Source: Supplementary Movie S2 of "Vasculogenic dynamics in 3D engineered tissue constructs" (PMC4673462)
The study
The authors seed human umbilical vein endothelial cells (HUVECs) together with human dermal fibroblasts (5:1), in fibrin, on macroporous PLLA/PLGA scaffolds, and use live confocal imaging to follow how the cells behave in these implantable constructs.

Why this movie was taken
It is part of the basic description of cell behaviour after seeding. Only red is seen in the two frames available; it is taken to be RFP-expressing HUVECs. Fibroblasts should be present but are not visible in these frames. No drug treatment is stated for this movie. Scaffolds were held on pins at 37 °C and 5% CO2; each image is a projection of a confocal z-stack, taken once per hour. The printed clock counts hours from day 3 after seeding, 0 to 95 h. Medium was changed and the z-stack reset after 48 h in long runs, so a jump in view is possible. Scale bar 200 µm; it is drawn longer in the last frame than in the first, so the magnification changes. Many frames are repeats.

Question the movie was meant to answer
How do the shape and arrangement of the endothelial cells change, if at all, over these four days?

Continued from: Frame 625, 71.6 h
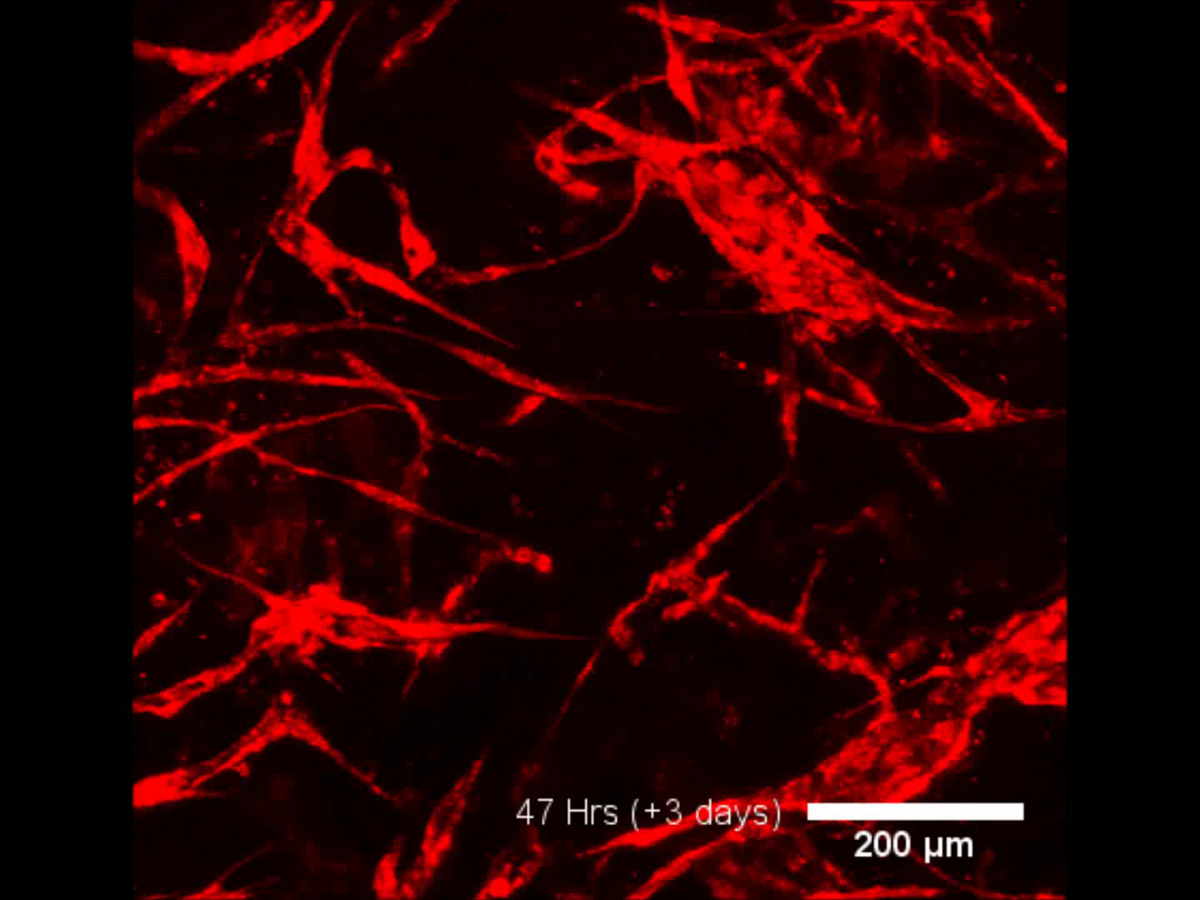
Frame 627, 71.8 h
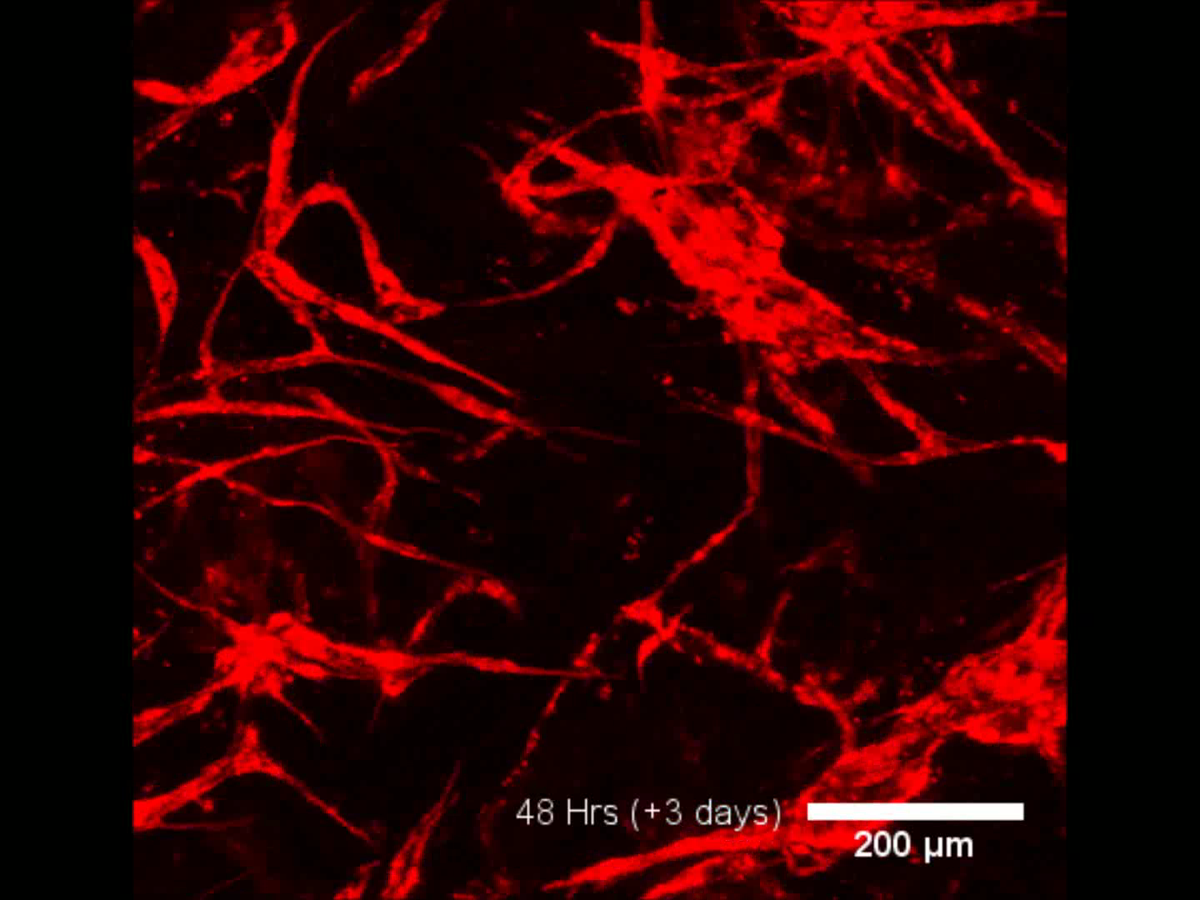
The HUVECs keep the routes they have built, while thin processes at the edges gain contacts. This is the 47–48 h step seen earlier, now in close-up. Below the branched cell, which was the compact cluster, one process newly joins a strand at a triangular node, a shape tension at a junction could produce; the other link, a thread at 47 h, thickens.

Other contacts also appear. The star-shaped cluster, formerly the folded sheet, lengthens its leading process by roughly 35 µm so that it crosses the chain beside it, a plausible pace for a process probing along fibrin. The cord beneath the elongated body now extends across that body's descending strand, taking in what had been separate specks. The thread to the lower chain thickens, but the chain's lower branch looks less attached to its central node.

Cells could extend or redistribute this quickly, but the 48 h stack reset could also reveal existing segments. It probably explains the brighter, less cobbled elongated body. The shared shift of about 45 µm is construct movement, not migration.

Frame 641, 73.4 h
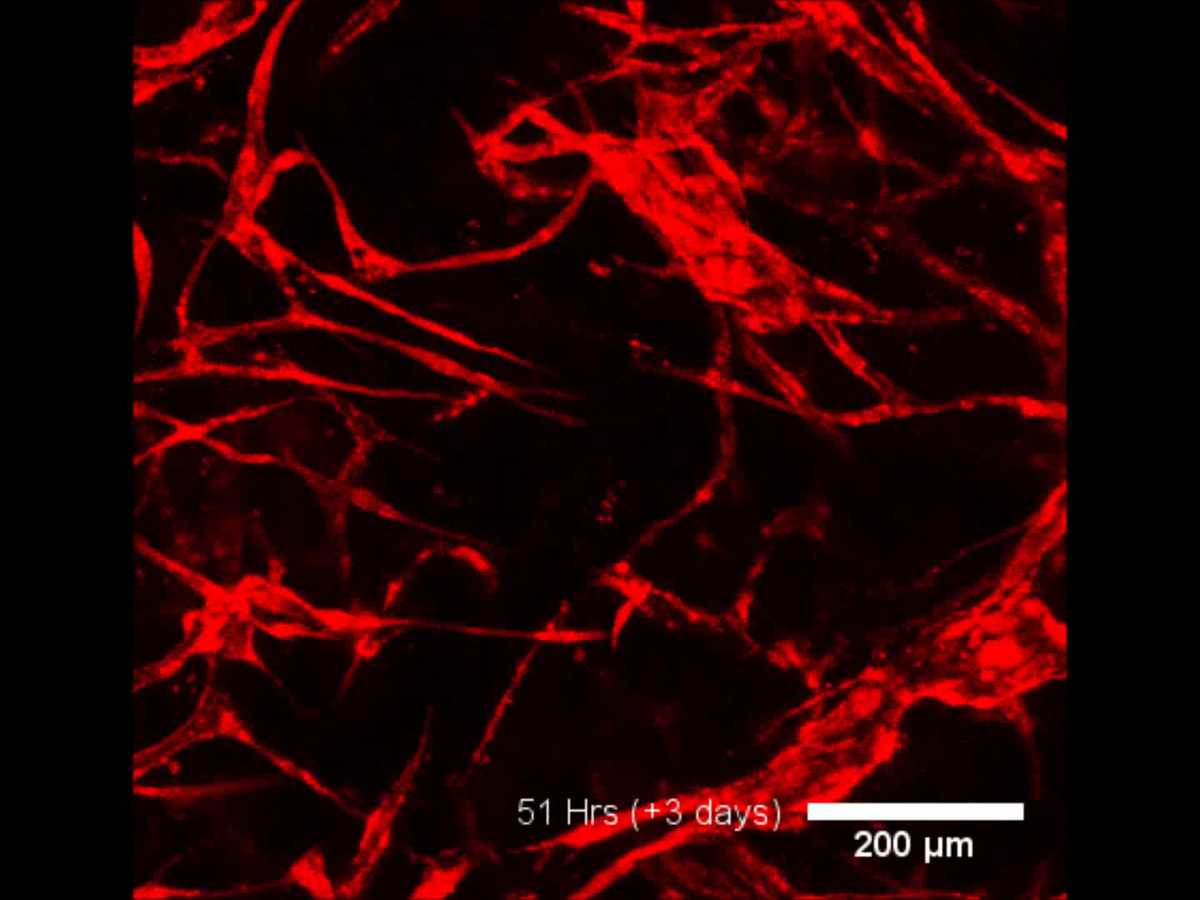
The HUVECs strengthen some contacts and thin others between 48 and 51 h, as selective stabilisation would predict. The roughly 200 µm bridge between the branched cell's looped arm and the elongated body, thread-like at its far end at 48 h, is continuous and thicker by 51 h, probably because cells or cytoplasm move along it after contact.

The star-shaped cluster's leading process advances another 30 µm or so relative to its surroundings. Having crossed the chain's lower branch, it reaches the spur of the central node, first as a faint tip around 49 h and then as a bright one by 51 h. The cluster itself opens into distinct arms, perhaps as tension draws its cells outward.

Meanwhile, the chain from that node to the lower sheet becomes beaded and interrupted, so this route may be regressing. A smooth curved link above the star-shaped cluster thins into an angular, branched cell shape, with its upper contact faint. Cell retraction fits, though a depth change could contribute. The shared shift of about 45 µm is construct drift.

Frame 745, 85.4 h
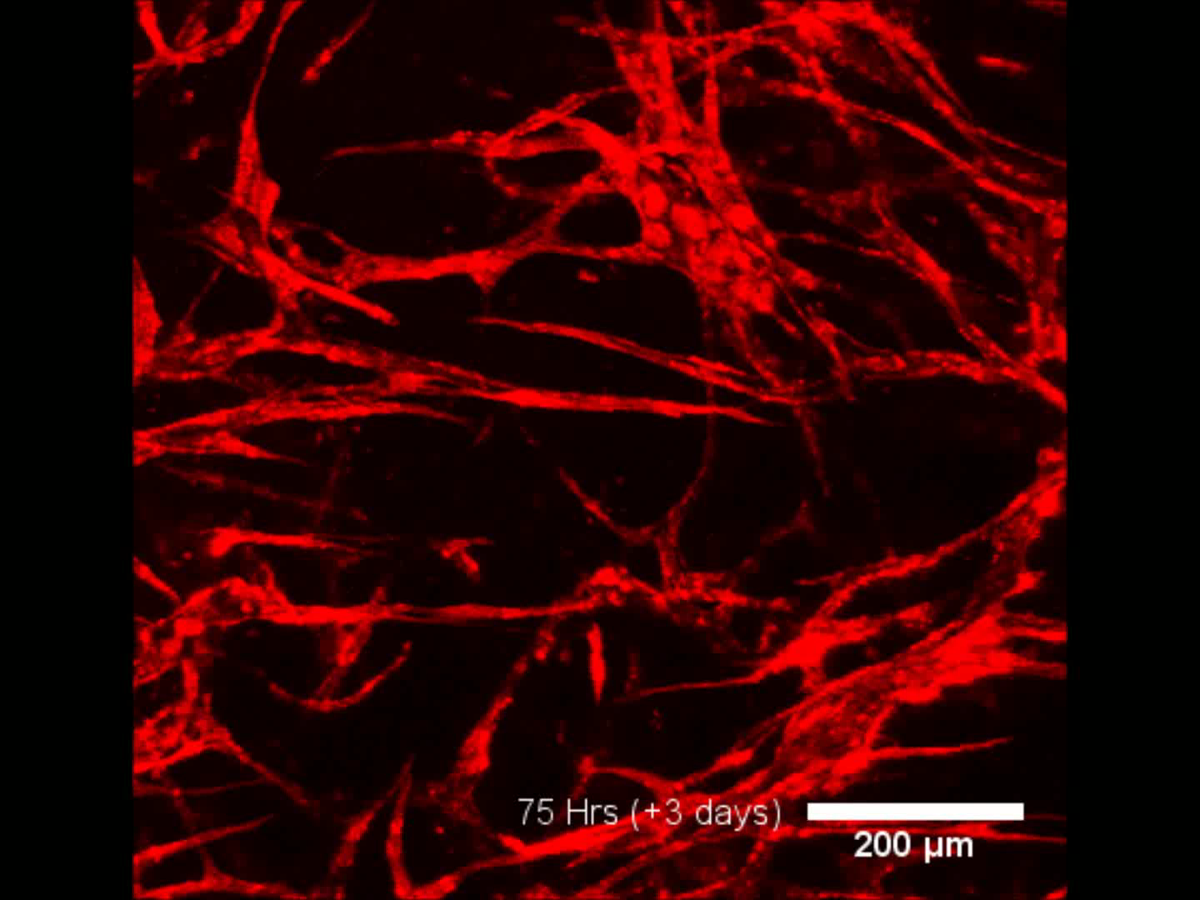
The HUVECs draw cells out of the remaining bodies into cords, while contacts are lost and remade. The large lower sheet, still mostly packed at 63 h, splits into roughly parallel cords with pointed ends by 71–75 h. At the elongated body's lower end, the link to the cord beneath thins into paired threads by 67 h and is largely lost by 71 h, when several fine processes emerge; some reach that cord by 75 h. The bridge to the branched cell thickens and gains a second root on the body, enclosing a mesh opening.

The parallel cords stall until about 63 h, then the leading one advances some 200 µm in 12 h, plausibly once traction has aligned fibrin ahead of it. The cord beneath the elongated body grows the opposite way, so two free ends approach each other side by side.

The earlier contact at the node's spur did not last: the spur separates as a spindle-shaped cell by 55–59 h, and the star-shaped cluster's process retreats. It regrows to the node by 71 h and is thick by 75 h. The node's chain to the lower sheet shortens, supporting regression, but its lower branch thickens and joins a curved cord from that sheet by about 61–73 h, so one route replaces another.

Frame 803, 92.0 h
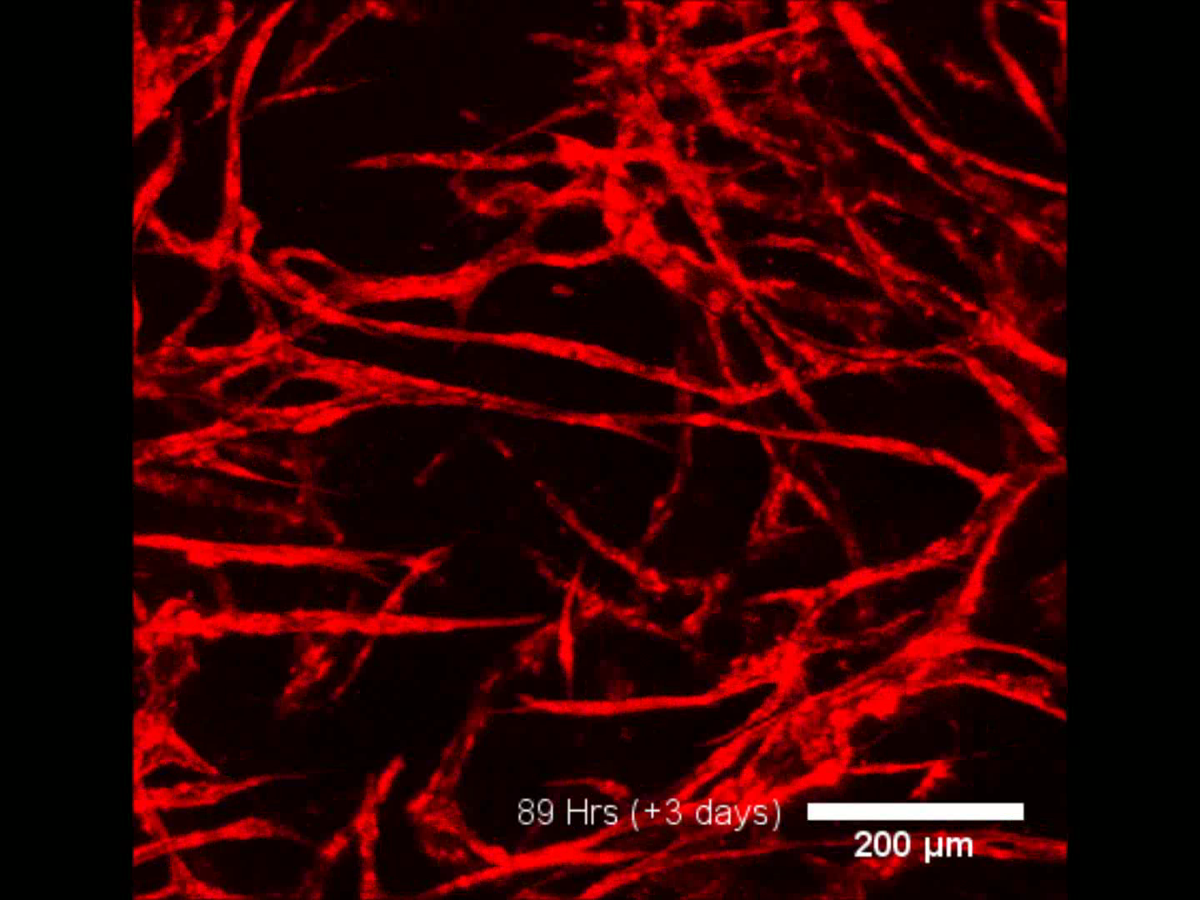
The HUVECs now complete long routes by end-to-end joining, while the neighbouring cell-rich body loosens. The upper of two parallel cords had a free end facing a cord from the neighbouring branched cell. Their tips slide alongside each other around 78–80 h, look joined from about 82 h, and form one smooth cord by 89 h. The lower cord advances roughly 200 µm, slowing after about 82 h, and meets the lower sheet's upper arm by 89 h. Leading-cell migration along traction-aligned fibrin probably explains this, with VE-cadherin securing contact.

The elongated body's packed rounded cells give way to crossing strands and mesh openings, most clearly after 80 h, as cells elongate and probably move out.

Pruning continues, but not every loss is final. The star-shaped cluster's thick process withdraws from the node between about 79 and 83 h, opening a gap of up to 30 µm while the node is still compact, so its thickness at 75 h did not mean lasting attachment. It then advances again, and by 89 h its tip lies within about 10 µm of the node's lower branch. The node itself breaks into pieces only from about 85 h; withdrawal or death could explain the fragments. No lumen is demonstrated.

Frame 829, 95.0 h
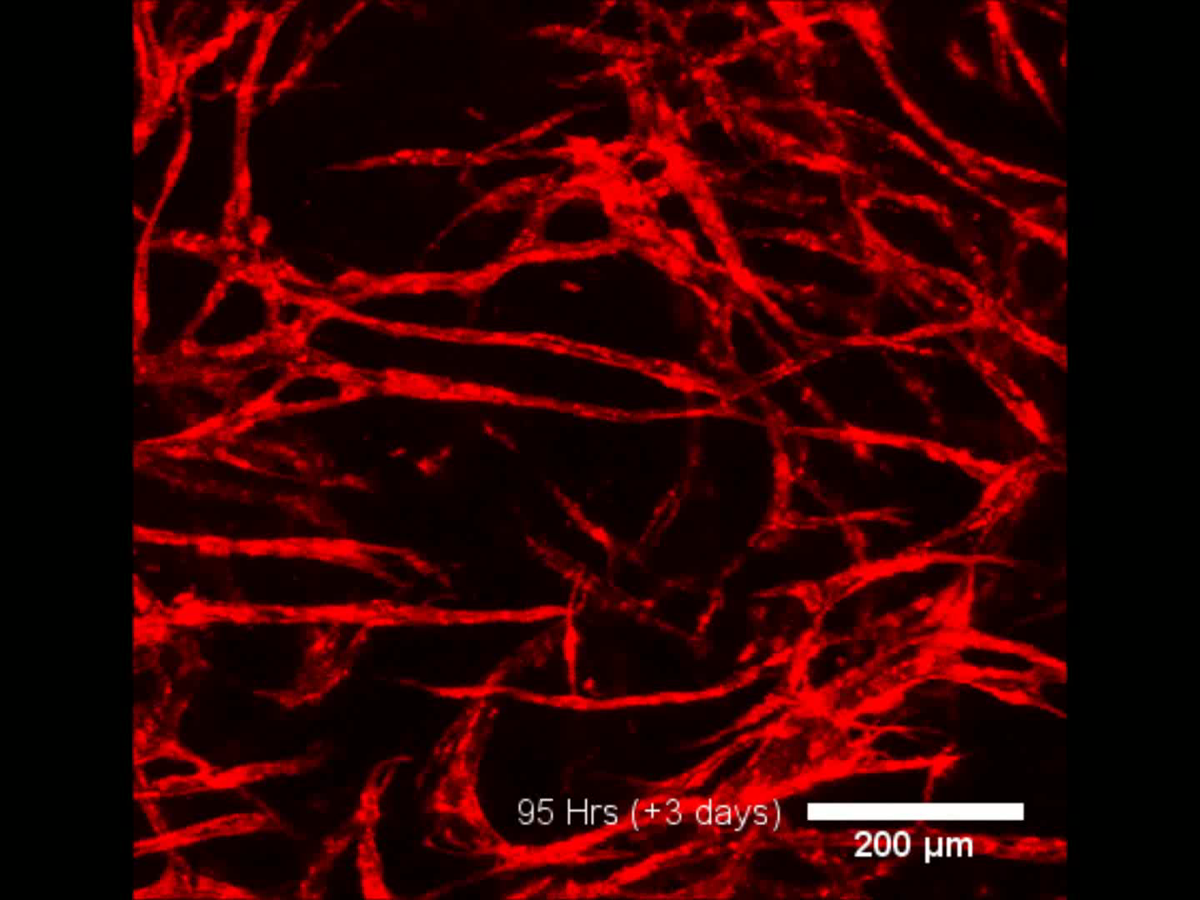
The HUVECs keep rewiring to the end of the movie, cutting one established connection while extending others. The lower sheet's upper arm stays thick until about 92 h, thins, and by 94–95 h is a pointed stump with at most a fine thread to the node above. That tapered shape fits contractile tension outlasting a weakening contact, with cells withdrawing toward the sheet. The route joined at 89 h was therefore provisional, although a second, thinner branch from the node persists.

Nearby, that branch and the small triangular loop each send out a fine process. A cord from the lower sheet advances roughly 90 µm across the cell-poor gap, a pace suited to leading-cell migration along fibrin, and crosses the node's old lower branch. The star-shaped cluster's process, which had pulled back earlier, now reaches or overlaps the spindle-shaped cell by 93–95 h. The two parallel cords converge toward a crossing node, probably through shared tension.

Over four days, clusters became a branched network, aligned mainly within neighbourhoods, that is still exchanging links; neither lumens nor perfusion is shown.

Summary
HUVECs in fibrin built a network from gathered clusters by sending cells out of them as cords. Integrin-based traction, matrix degradation and VE-cadherin contacts, with support from unseen fibroblasts, probably drive this, as in comparable cultures; in fibrous matrices, endothelial traction aligns fibres between cells before they extend and touch (PMC10797481). The movie shows the course twice, wide and then close up. At 0 h (day 3), thick bodies, sheets, short cellular chains and rounded single cells lay apart. Over the first 8 h, gaps in bodies filled, single cells became spindle-shaped and processes emerged. From about 13 to 47 h, cords lengthened at several to tens of µm per hour and bridged cell-poor regions, while some clusters fused. From 48 to 76 h, bodies frayed into cords and loops closed as other links broke. From 76 to 95 h remodelling did not slow: strand length still rose by about 10%, the two upper sheets spread toward each other, cords joined at 80–89 h and a thick connection was lost at 92–95 h. Neither lumens nor perfusion was demonstrated.

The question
Yes: the endothelial cells changed from separate compact bodies and rounded cells into elongated cells arranged in an interconnected network. In the wide view, separate labelled pieces fell from about 150 at 0 h to 50 at 47 h and 20 at 95 h, while total strand length rose by about 80%. The movie answers this clearly for shape and arrangement: compare 0 h with 76 h in the wide view, and 0, 47 and 95 h in the close-up. Intermediate frames show extension, joining and loss, so the change was not one-way growth. It answers only partly how this happened, because fibroblasts, fibrin, junctions and divisions are unseen, and projection can mimic contact. The 48 h reset and altered depth limit some comparisons, and one construct gives no measure of variability.

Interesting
1. Neighbouring cords become more parallel, although no flow is stated, yet different regions point in different directions: order within patches of about 400 µm rises from 0.25 to 0.46 (1 is parallel), but across the field it reaches only 0.27. Local traction between bodies or scaffold struts would explain this better than one pull between the pins. I am confident of the local alignment, less so of the cause. Imaging fibrin fibres and fibroblasts, rotating or releasing the pins, and inhibiting myosin would test it.

2. Thick connections can still be lost, and some are remade: the star-shaped cluster's process withdraws at about 79–83 h but re-advances to reach a neighbouring cell by 93–95 h, and the lower sheet's arm thins at 92–95 h. Thickness may therefore not mean stable adhesion. I am moderately sure, given possible depth changes. Live VE-cadherin imaging, tension-releasing laser cuts and a caspase reporter could separate weak junctions, retraction and death.

3. Packed bodies open into meshes as nearby cords grow, suggesting they act as cell reservoirs. I am fairly sure they loosen, but division or newly visible cells could also supply cords. Sparse photoconversion of cells within one body, with a nuclear division marker, would trace the source.

